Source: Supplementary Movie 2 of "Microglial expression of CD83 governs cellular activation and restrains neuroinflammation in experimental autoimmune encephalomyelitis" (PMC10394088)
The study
The authors examine where and when microglia, the resident macrophages of the central nervous system, express CD83, and what happens when it is deleted in mice, in health and in experimental autoimmune encephalomyelitis, a model of neuroinflammation. They also culture microglia to test their responses to different stimuli.

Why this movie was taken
It is part of the basic description of the microglia culture method. Microglia, apparently from adult mouse brain and kept in M-CSF and TGF-β, were given myelin debris (20 µg/ml) labelled with pHrodo, a dye that fluoresces more brightly in acidic surroundings. The movie is a single field: cells in greyscale transmitted light, with a red overlay that is presumably pHrodo (no colour key is given). Genotype is not stated for this movie. Pictures were taken every 10 min for 5 h; a clock is printed at bottom right. No scale is given.

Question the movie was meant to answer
How do cultured microglia interact with the labelled myelin over time, and does the red signal change in amount or position relative to the cells?

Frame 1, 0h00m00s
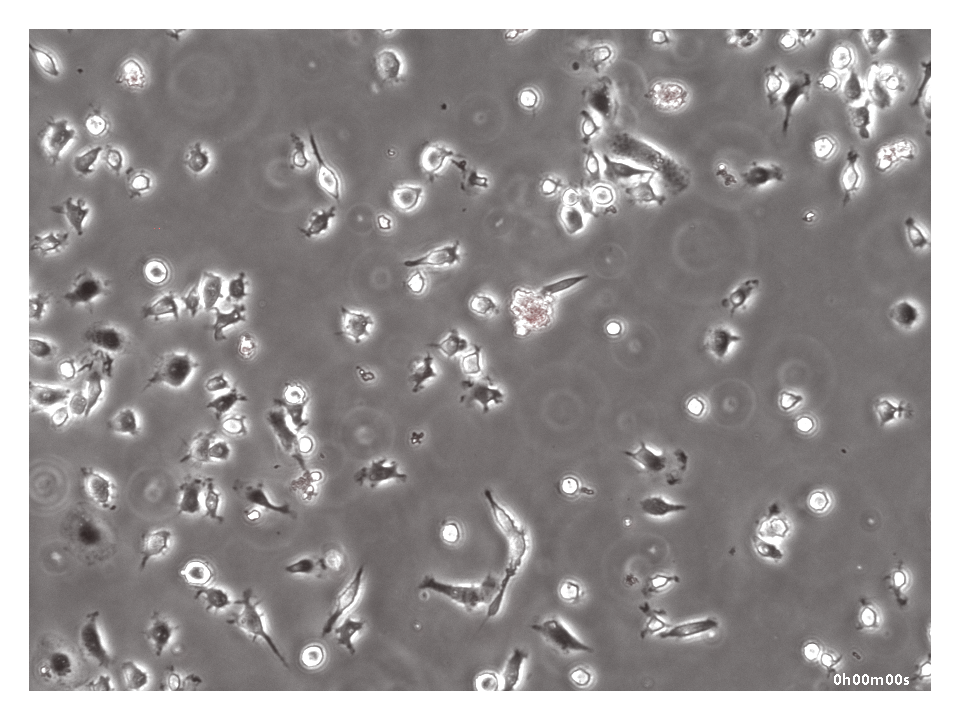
Microglia are the brain's resident phagocytes. In this dish, M-CSF supports their survival through CSF1R, while TGF-β helps preserve a homeostatic identity. From other work, microglia recognise myelin debris through receptors such as TREM2, complement receptor 3 and scavenger receptors, then wrap it in actin-driven membrane. The resulting phagosome acidifies through the proton-pumping V-ATPase and fuses with lysosomes, where the lipid-rich cargo is broken down. Because pHrodo brightens as pH falls, the experiment can follow both the gathering of myelin and its delivery to acidic compartments.

At the start, the culture shows little sign of acidified cargo. Nearly all cells lack detectable pHrodo signal, which is weak and confined to a few granular clumps. The largest is probably a myelin aggregate, still faintly fluorescent at neutral pH, although a cell beneath or already packed with debris cannot be excluded. One spindle-shaped microglial cell touches its edge with one tip, so contact has begun, but uptake is not shown.

The cells are heterogeneous: some are spindle-shaped or bear short processes, a few are spread flat, and many are round and refractile, probably weakly attached or, in some cases, dying. A single frame cannot tell which are motile or phagocytic.

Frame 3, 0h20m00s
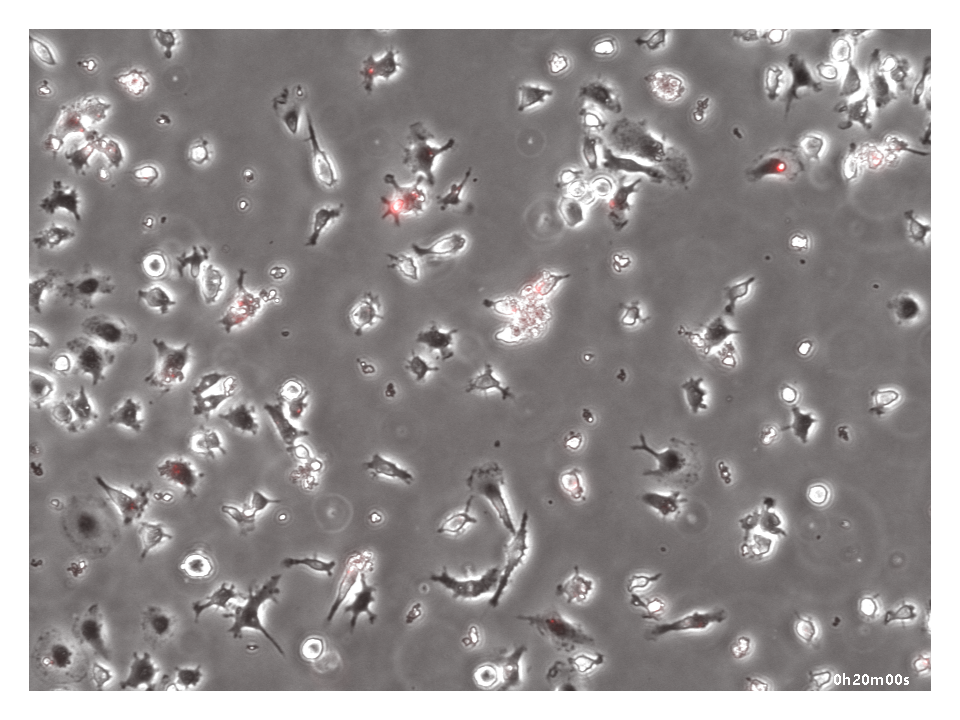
The microglia have begun engulfing myelin and delivering it to acidic compartments. pHrodo was barely detectable inside cells at 10 min, but by 20 min a minority carry bright puncta within their outlines, while the largest free aggregate stays comparatively dim. Brightening tied to cells fits phagosome acidification by V-ATPase, which in other macrophages takes minutes, better than debris simply settling, though debris stuck on a cell's upper surface could account for some spots.

Intermediate steps are visible too. One cell had a granular clump against its side at 10 min and now shows brighter pHrodo over its body. A spindle-shaped cell gained a clump at its tip, and weak signal now extends into the cell. More cells have also attached to the central aggregate.

Several round, refractile cells have spread and extended processes, so at least those were viable rather than dying. This probably reflects actin-driven adhesion, which would also increase their reach. Most cells still lack clear signal.

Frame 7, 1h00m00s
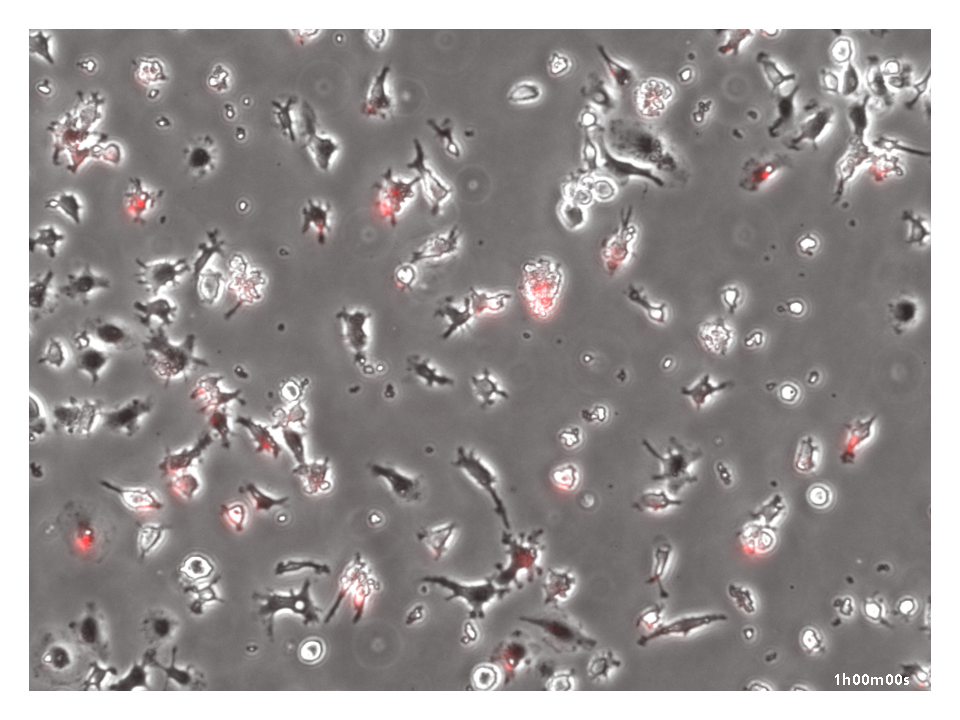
The microglia are now loading and acidifying myelin in many more cells: total pHrodo rises about fivefold between 20 min and 1 h, and individual cells show the sequence. A thin spindle-shaped cell in the lower centre had no signal at 20 min, held debris against its side at 30 min, showed faint internal pHrodo at 40 min, and by 1 h is a contracted, branched cell with a bright centre. That lag of about 10 min between contact and brightening fits engulfment followed by V-ATPase-driven acidification. In one broad, flat cell, signal appears by 30 min over the dark, granular centre and stays there, probably in phagosomes that dynein has gathered. From about 30 to 60 min the pHrodo overlay slips by roughly a third of a cell width relative to the cells, so finer placement inside a cell cannot be read.

The central aggregate has been drawn into a compact, brighter mass, and a microglial cell has separated from it carrying labelled granules. It is therefore no longer simply free debris; attached cells are probably acidifying parts of it. Other granular clumps stay dim, so gathering can precede acidification. Several cells still lack signal, perhaps through limited contact with debris.

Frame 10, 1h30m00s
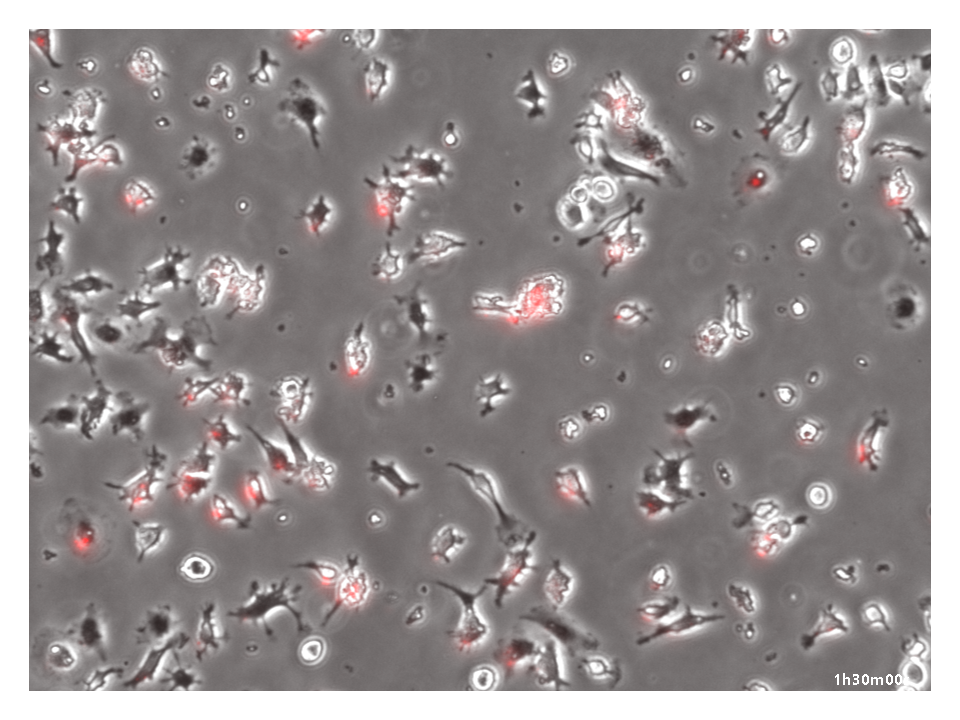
The microglia are still collecting and acidifying myelin, but the spread to new cells looks more gradual: total pHrodo grows by about a third since 1 h. One cell that carried only small granules at its lower end at 1 h shows faint pHrodo there at 1h10, and by 1h20 has become a refractile, granular cell with a brighter end, again fitting acidification soon after capture. In the lower left, an unlabelled spindle-shaped cell touches a labelled clump with its tip at 1h20 and has pHrodo against its own body by 1h30; it has probably bitten material off the clump, although overlap is possible.

Carrying cargo does not end foraging. The labelled cell that left the central aggregate turns back and by 1h30 rejoins it through an elongated body, so its phagocytic capacity is probably not exhausted. Right of centre, another elongated cell reaches a small clump with its tip by 1h30; that clump stays dim, again separating capture from acidification.

One signal-bearing cell flattens as its pHrodo condenses into a compact central spot, consistent with phagosome clustering or fusion with lysosomes. Signal now sits toward the same side of nearly all cells, including unrelated ones far apart, so this one-sidedness is an overlay shift and not cell polarity.

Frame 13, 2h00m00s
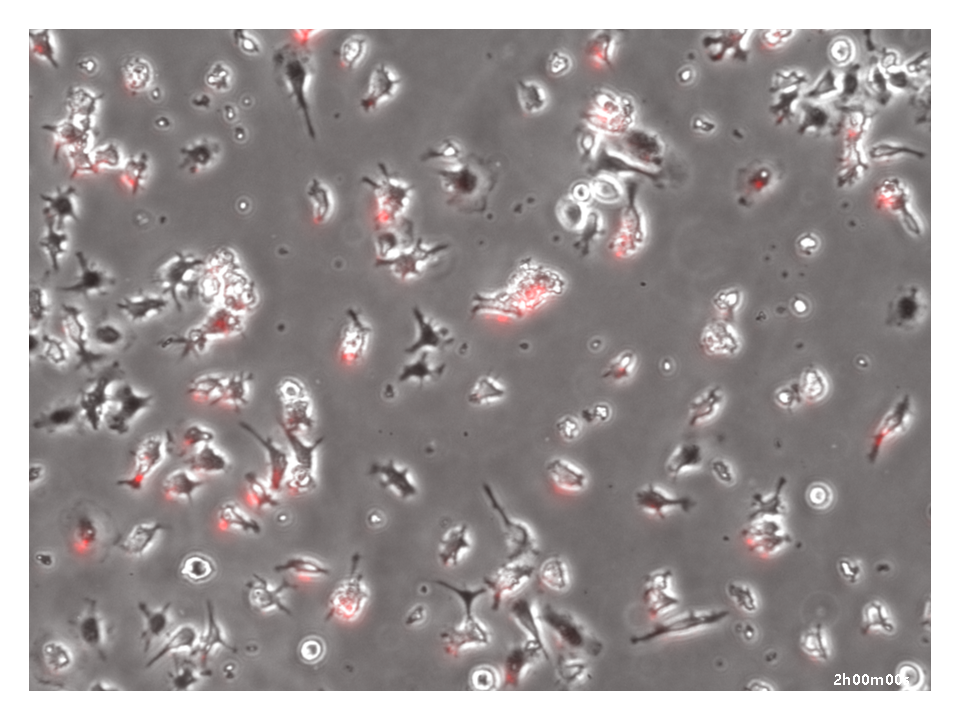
The microglia are now mostly reworking captured myelin, with only a few cells newly gaining signal, while total pHrodo still climbs by about a sixth. Beside the large, dim cluster on the left, a spread cell bearing granules and only weak pHrodo at 1h30 moves against the cluster's lower edge by 1h50, and a bright patch appears over its leading part by 2h. That timing suggests its cargo is acidifying, though overlap hides which cell owns the signal. Right of centre, the small clump touched by an elongated cell's tip is gone from its place by 1h40 as the cell shortens and rounds, and faint pHrodo shows at the cell's base by 1h50: probably engulfment followed by slow acidification. In the lower left, the spindle-shaped cell that touched a clump has left it by 1h40 and keeps signal of its own, which supports uptake over overlap. At the central aggregate, the attached cell and the mass merge into a more elongated body, but its pHrodo barely rises.

Shape change alone does not mean uptake: one large branched cell retracts by 2h without clear signal. Unlabelled cells in debris-poor areas keep remodelling their processes, so limited access, rather than immobility, may explain their lack of cargo.

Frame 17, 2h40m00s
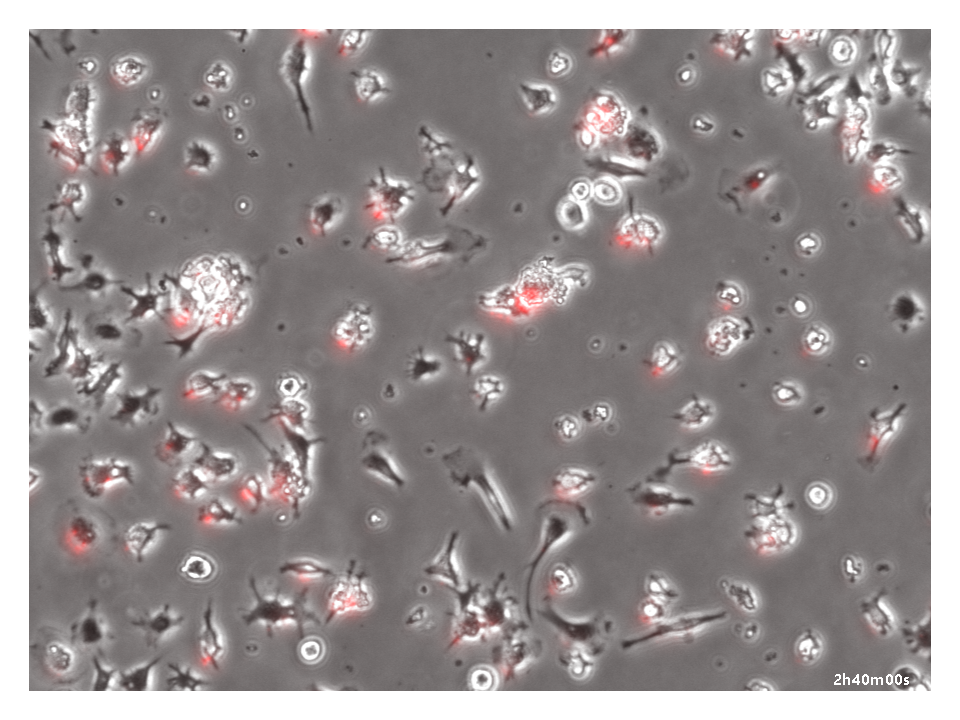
The microglia are now gathering around shared debris while continuing to acidify cargo. The number of labelled patches hardly changes from 2h, yet total pHrodo rises by nearly a quarter, much of it in the clusters. Beside the left-hand cluster, the bright patch spreads out by 2h10 as its cell rounds into the mass. Another cell spreads along the side at 2h10, granular bodies with pHrodo collect at its base by 2h20 to 2h30, and by 2h40 cells and debris form a tight, rounded mass whose signal is about 70% higher than at 2h. Actomyosin traction probably compacts it. Its centre looks weakly fluorescent, but bright granules hide pHrodo in this overlay, so unacidified material there cannot be concluded.

In the upper granular cluster, pHrodo rises nearly threefold between 2h and 2h40, fitting continuing phagosome acidification. One flat cell puts out processes yet keeps its compact central spot, consistent with cargo held in a stable lysosomal compartment.

Contact does not commit a cell to staying: one elongated cell leaves the lower-centre group behind a broad leading edge, probably an actin-driven lamellipodium, without clear pHrodo signal.

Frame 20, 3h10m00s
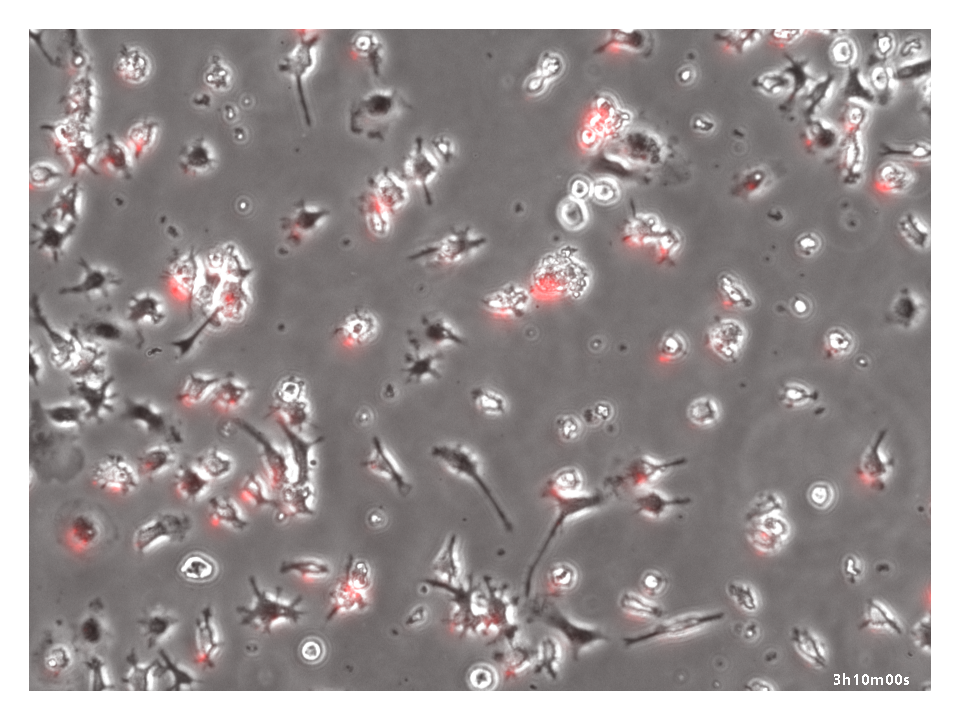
The microglia are still acidifying and rearranging myelin, but their gatherings prove reversible. At the central aggregate, the attached cell pulls away by 2h50 with its own pHrodo signal, while the granular mass rounds up. Its total signal has hardly changed since about 1h20; its one-sided look follows the shift seen in all cells. The left-hand cluster loosens from 2h50, and by 3h10 separate cell bodies show, two of them with clear signal. Its tight shape at 2h40 was therefore not lasting compaction; shifting adhesion and actomyosin tension probably explain both states. The upper granular cluster keeps brightening, by about half since 2h40.

Right of centre, a granular, weakly labelled cell lengthens by 3h10 as its pHrodo concentrates into one bright spot, consistent with phagosomes clustering or acidifying further.

The elongated cell that left the lower-centre group reaches a labelled, rounded neighbour. Signal covers its front at 3h00, but by 3h10 lies mainly beside the neighbour, so overlap is likelier than cargo transfer. Near the upper edge, an unlabelled cell seizes a granular body that had lain still since it settled by 20 min. At 3h10 the body has been pulled toward the cell by about half its width, and the two-lobed outline shows capture, not division. The body may be a myelin clump or a dead cell.

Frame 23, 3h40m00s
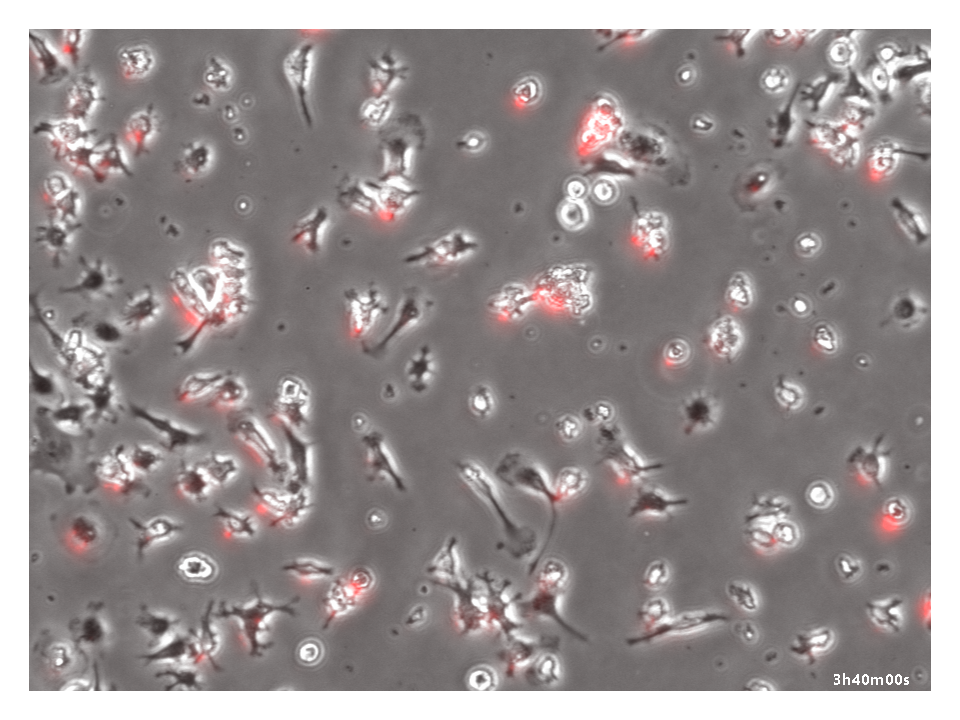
The microglia are still acidifying cargo while they migrate and regroup, and one completes a clear uptake. Near the upper edge, the cell that had seized the granular body forms one rounded, almost unlabelled outline with it by 3h20. The body is gone from its place, and by 3h30 the rounded cell carries a bright pHrodo spot that persists at 3h40. Engulfment followed by acidification within about 10 min explains this sequence best; a labelled arrival cannot be strictly excluded, but no other cell is seen nearby.

Total pHrodo rises by about a sixth from 3h10. Part of this is a bright cell entering from the right, and part is further brightening of the upper granular cluster.

The elongated cell beside the rounded, labelled neighbour builds a ruffled front by 3h30 and advances away by 3h40. pHrodo stays at their junction, which supports overlap rather than cargo transfer. A nearby star-shaped, unlabelled cell polarises into a thin body with a broad front, probably through actin assembly there and myosin contraction behind, but gains no signal. In the upper-centre group, cells pack together by 3h20, then one spreads a wide lamella and another leaves. The group's pHrodo narrows to a bright spot, through phagosome clustering or cell rearrangement. The central aggregate flattens as its former partner rejoins it.

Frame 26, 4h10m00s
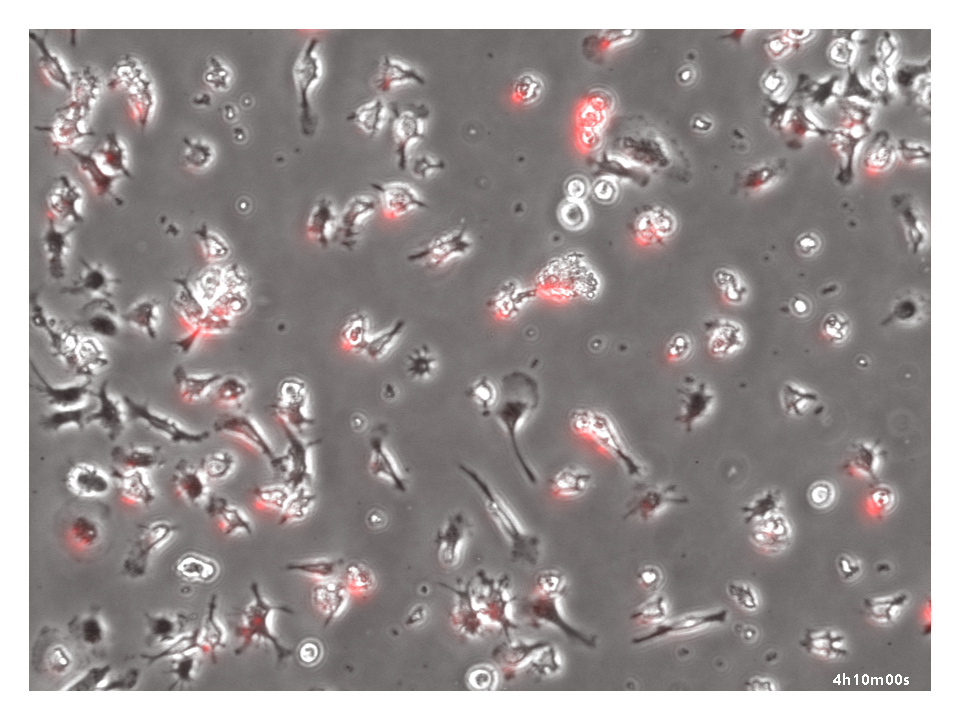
Most microglia are now holding acidified cargo while they move and change shape, and total pHrodo has levelled off since 3h40. One cell right of centre is still taking up material. Two small granular clumps had lain almost still in front of it since about 1h30. The first disappears as the cell's front sweeps over it by 3h50; the second makes contact at 4h00 and lies within the cell's outline by 4h10. pHrodo over the cell more than doubles between 3h40 and 4h10. This is probably engulfment of debris or dead-cell fragments, although a single plane cannot exclude clumps lying beneath the cell. The brightening begins before the second clump is reached, so it reports the first clump or cargo captured earlier.

The unlabelled elongated cell separates fully from its labelled neighbour, which keeps the signal, further supporting overlap rather than transfer. Its front narrows at 4h00, then opens into a broad fan by 4h10 with a long tail behind, consistent with pulsed actin protrusion and rear contraction.

The central aggregate stays tethered to its labelled partner without a clear gain in pHrodo, so net acidification there appears to have stalled despite sustained contact. In contrast, the upper granular cluster has brightened by about a fifth since 3h40.

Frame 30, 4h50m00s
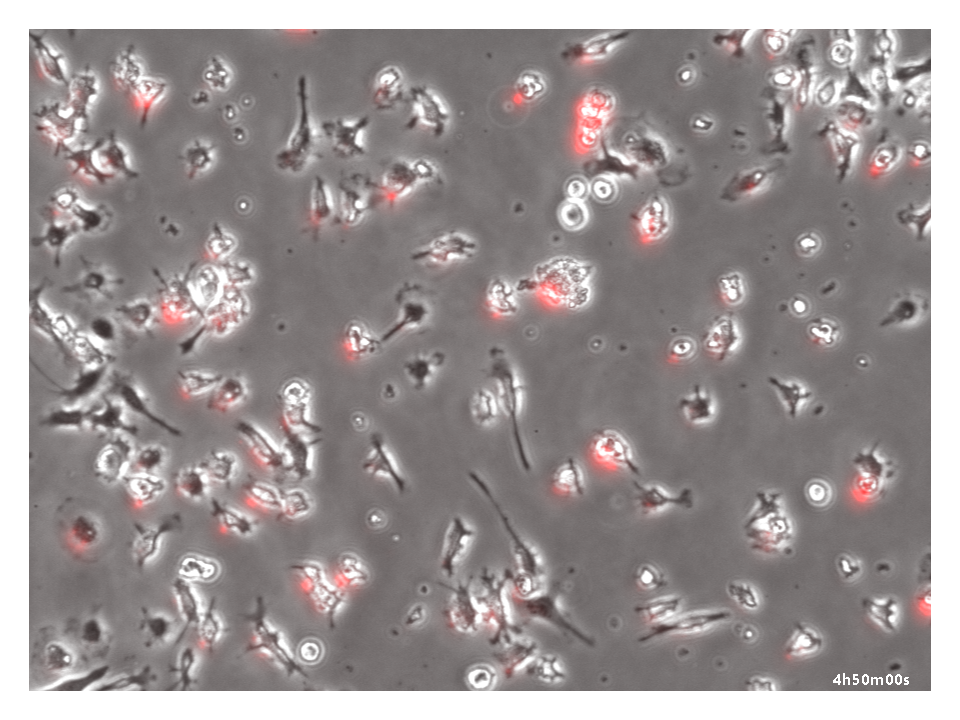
The microglia are now mainly contracting, polarising and regrouping around cargo they already hold, and total pHrodo stays level. Right of centre, the cell that was taking up granular clumps shortens from 4h30 and is a rounded body with a short tail by 4h50, its pHrodo concentrated in one mass. It has moved off the spot where the clumps had lain, and nothing is left there, which strongly supports their uptake. Actomyosin contraction probably packs the phagosomes together. The cell's total signal hardly changes after 4h20, so the compact spot reflects packing rather than a further fall in pH.

In the lower left, a branched cell with central pHrodo becomes a spindle and its signal weakens, probably as compartments spread out or leave focus; degradation cannot be inferred. Nearby, a thin cell pulls back from a bright neighbour and joins a granular one by 4h40. Signal at that contact may be cargo the thin cell already carried.

The fan-shaped cell collapses its front by 4h20, confirming that protrusion is transient. Another unlabelled migrant reaches the lower-centre group without clear pHrodo gain. At the central aggregate, a gap opens at about 4h30 as the labelled partner lets go, leaving a short granular strand on the mass. The aggregate is still large and its pHrodo has not grown, so its processing looks incomplete.

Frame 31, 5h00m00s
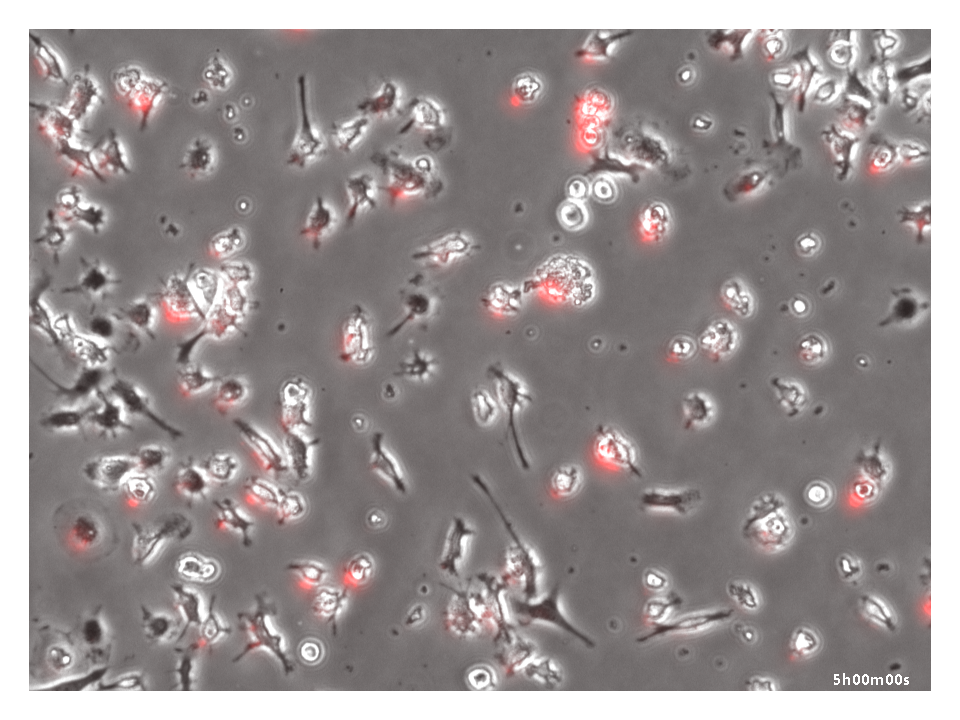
At the end of the series, the microglia are mostly keeping acidified cargo while contacts and shapes turn over, with no widespread new uptake. The labelled cell left of centre elongates and its pHrodo spreads along one side, while its unlabelled, tailed neighbour retracts from contact without gaining signal. Touching therefore did not visibly transfer cargo here.

In the lower left, the thin cell appears to separate from its granular partner with pHrodo on its own side, supporting the idea that it already carried that cargo. The spindle-shaped cell nearby branches again and remains labelled, so its earlier weakening gives no evidence of degradation. In the upper-centre group, one cell spreads broadly yet keeps its bright lower-edge spot, probably actin remodelling around a lasting acidic compartment.

The two largest debris masses end differently. The upper granular cluster is strongly fluorescent throughout, whereas the central aggregate remains a large granular mass whose signal has changed little since about 1h20. Over five hours, cell-associated pHrodo rose steeply at first, then more slowly until about 3h40, and then levelled off into retention and redistribution; many cells still lack clear signal, and complete myelin digestion is not shown.

